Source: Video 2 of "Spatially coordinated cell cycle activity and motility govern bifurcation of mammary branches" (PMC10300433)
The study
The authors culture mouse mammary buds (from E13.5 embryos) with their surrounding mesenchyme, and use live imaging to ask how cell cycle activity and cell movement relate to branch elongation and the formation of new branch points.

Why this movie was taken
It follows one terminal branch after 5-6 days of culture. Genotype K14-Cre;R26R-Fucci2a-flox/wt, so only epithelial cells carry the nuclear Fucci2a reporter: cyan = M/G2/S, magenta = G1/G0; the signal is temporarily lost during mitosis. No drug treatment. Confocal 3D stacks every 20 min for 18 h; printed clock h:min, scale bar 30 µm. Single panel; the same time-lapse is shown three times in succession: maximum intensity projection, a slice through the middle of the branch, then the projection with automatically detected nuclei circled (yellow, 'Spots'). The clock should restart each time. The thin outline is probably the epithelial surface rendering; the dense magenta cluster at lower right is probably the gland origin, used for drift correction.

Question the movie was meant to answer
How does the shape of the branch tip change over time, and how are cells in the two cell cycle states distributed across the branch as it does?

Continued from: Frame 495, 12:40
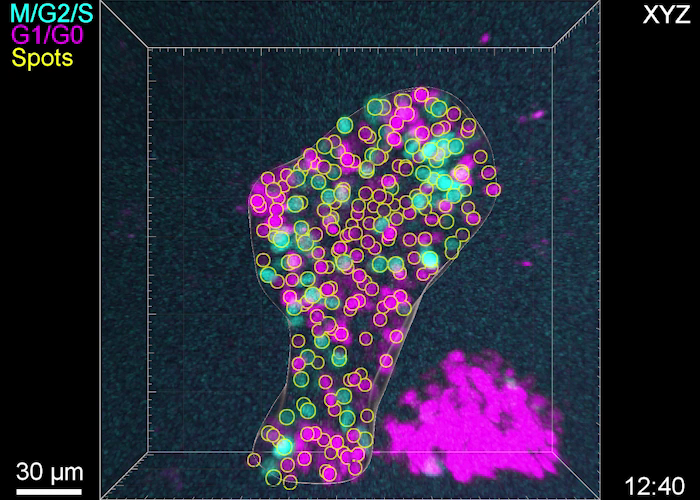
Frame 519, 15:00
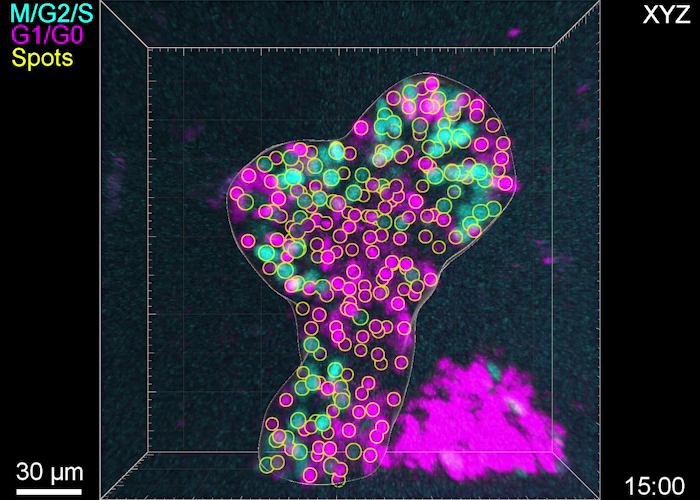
The tip bifurcates as the front between the corners sinks about 6 µm, mostly between 13:00 and 14:20, and then holds while both lobes round out. The bulb widens by about 20 µm but advances only about 6 µm, so growth has turned sideways. The cleft therefore starts by inward movement as well as by lobe outgrowth.

The shoulder's tight G1/G0 cluster spreads along its expanding rim, probably by rearrangement or by being pushed from within. Detected S/G2/M nuclei concentrate in both lobes and along the front between them, leaving the junction and neck mostly G1/G0. This pattern sharpens from 13:40 to 15:00, alongside the sinking, so timing does not show which drives the other. An S/G2/M nucleus still sits at the notch, and others persist in the lower stalk.

The bright S/G2/M nucleus on the origin-facing flank moves about 7 µm farther forward and is lost after 14:20, consistent with mitosis, although no division is resolved.

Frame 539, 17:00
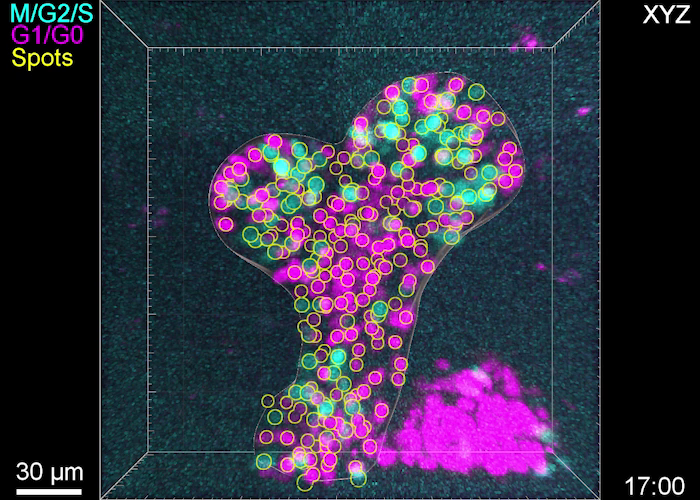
The daughter tips are growing apart sideways around a cleft that hardly moves. The smaller lobe spreads about 8 µm outward and about 3 µm forward and becomes a rounded tip. The leading lobe widens about 4 µm without advancing, and the cleft floor sinks only about 2 µm.

A bright S/G2/M nucleus inside the smaller lobe, apparently the same one throughout, moves steadily with the rim, about 6 µm outward and 5 µm forward. A G1/G0 nucleus on the leading lobe's cleft-facing flank stays nearly fixed. Cells deep in the lobe are thus displaced along with its edge, by migration or pressure from growth, rather than tissue being added only at the rim.

G1/G0 nuclei in the junction brighten, suggesting progress through G1, and the smaller lobe's proximal flank loses many S/G2/M nuclei as it smooths into the stalk. The bright S/G2/M nucleus at the notch is lost after 15:40, through mitosis, fading or movement. A few S/G2/M nuclei remain nearby and in the lower stalk, so cycling is biased toward the tips but not exclusive to them.

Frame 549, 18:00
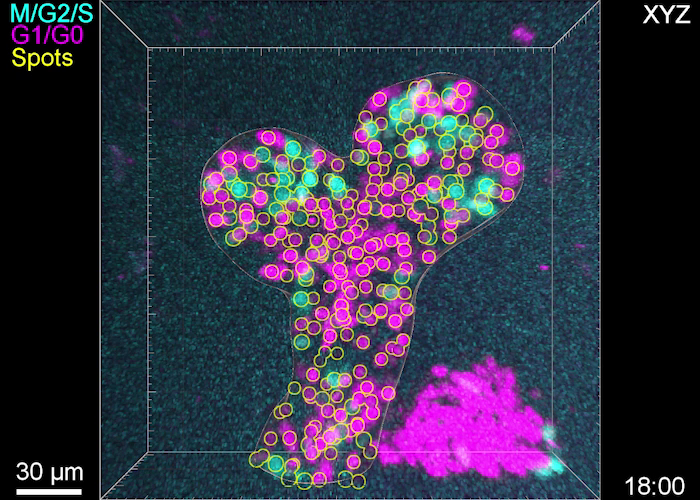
The cleft resumes sinking as the two tips stay apart, so branch-point reshaping continues after the split. Its floor retreats about 6-8 µm, starting in the first 20 minutes and continuing through the hour, while the smaller lobe spreads about 4 µm outward and 1-3 µm forward and the leading lobe stays nearly still. This supports inward movement in bouts, perhaps from rearrangement, contraction or matrix restraint.

An S/G2/M nucleus beneath the cleft, apparently the same one throughout, shifts about 7 µm toward the smaller lobe, mostly in the last 20 minutes. Cells may thus be leaving the branch point for a tip, so movement as well as cell cycle exit could deplete it of cycling cells.

The bright S/G2/M nucleus followed in the smaller lobe is lost by 17:40, possibly through mitosis, and S/G2/M signal thins along the leading lobe's proximal flank by 18:00. Cycling cells remain concentrated in both tips, with a few in the stalk, while G1/G0 cells dominate the junction.

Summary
This embryonic mammary branch grows as a solid epithelial cord that lengthens and then splits, probably by combining division with cell movement; the supporting mesenchyme is unlabelled. At 00:00 it has one rounded tip, and S/G2/M cells predominate from tip to stalk. By 06:40 the tip has advanced over 30 µm and become bulbous above a narrowing neck. Detected nuclei increase, mostly in G1/G0, consistent with division followed by G1. From about 06:40 to 12:40 the front flattens, advance slows from about 6 to 3 µm/h and two unequal corners emerge. S/G2/M cells begin separating into two groups by 09:00-10:00, and the core between them is mostly G1/G0 by about 11:00. The front sinks about 6 µm from about 13:00, and two lobes flank a cleft by 15:00, with S/G2/M cells enriched in the lobes and beside the cleft, and G1/G0 cells filling the junction and neck. The lobes then spread sideways, and the cleft deepens again after 17:00. Nuclei travelling with the advancing tip or lobe show that cells are displaced, actively or passively, while cycling adds more; detected nuclei roughly double over the 18 h.

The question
The tip changes from a rounded end to a bulb, then to a broad asymmetric front and two lobes. The projection at 00:00 and 15:00, the slice at 06:40 and the circled nuclei at 18:00 show this clearly. S/G2/M cells are first widespread, then mixed with G1/G0 cells, and finally enriched in both daughter tips, while G1/G0 cells dominate the junction behind the cleft and the upper stalk. Neither state is exclusive: S/G2/M cells stay common at the cleft margin until about 17:00 and persist in the lower stalk. The movie therefore answers the descriptive question clearly for this branch, but only partly in numbers, because detection misses some nuclei. The core's shift to G1/G0 precedes the sinking of the front by about 2 h, so it could help set up the split, but the movie does not show whether cycling differences cause it.

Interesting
First, the cleft sinks in bouts, about 13:00-14:20 and after 17:00, with a near-pause between. This could reflect episodic contraction, rearrangement or matrix restraint. In mammary organoids, tips likewise flatten before clefting and cells slow near the nascent cleft (PMC10112963). I am fairly sure of the timing in this branch, but not the cause. Imaging myosin and matrix, then locally ablating or inhibiting contractility, would test it.

Second, a bright G1/G0 cluster stays at the shoulder's rim as it moves outward, and forms a ring-like group at 15:00. These cells might lead migration or be pushed by growth behind them. I am moderately sure the cluster persists. Sparse membrane labelling, 3D tracking and local photoablation could separate these possibilities.

Third, the stalk loses most S/G2/M nuclei around 04:00-06:40, yet regains some lower down by about 10:40. Partly synchronised cycles could explain this better than lasting quiescence, but incoming cells or detection changes remain possible, so confidence is low to moderate. Lineage tracking with an EdU pulse would test re-entry.

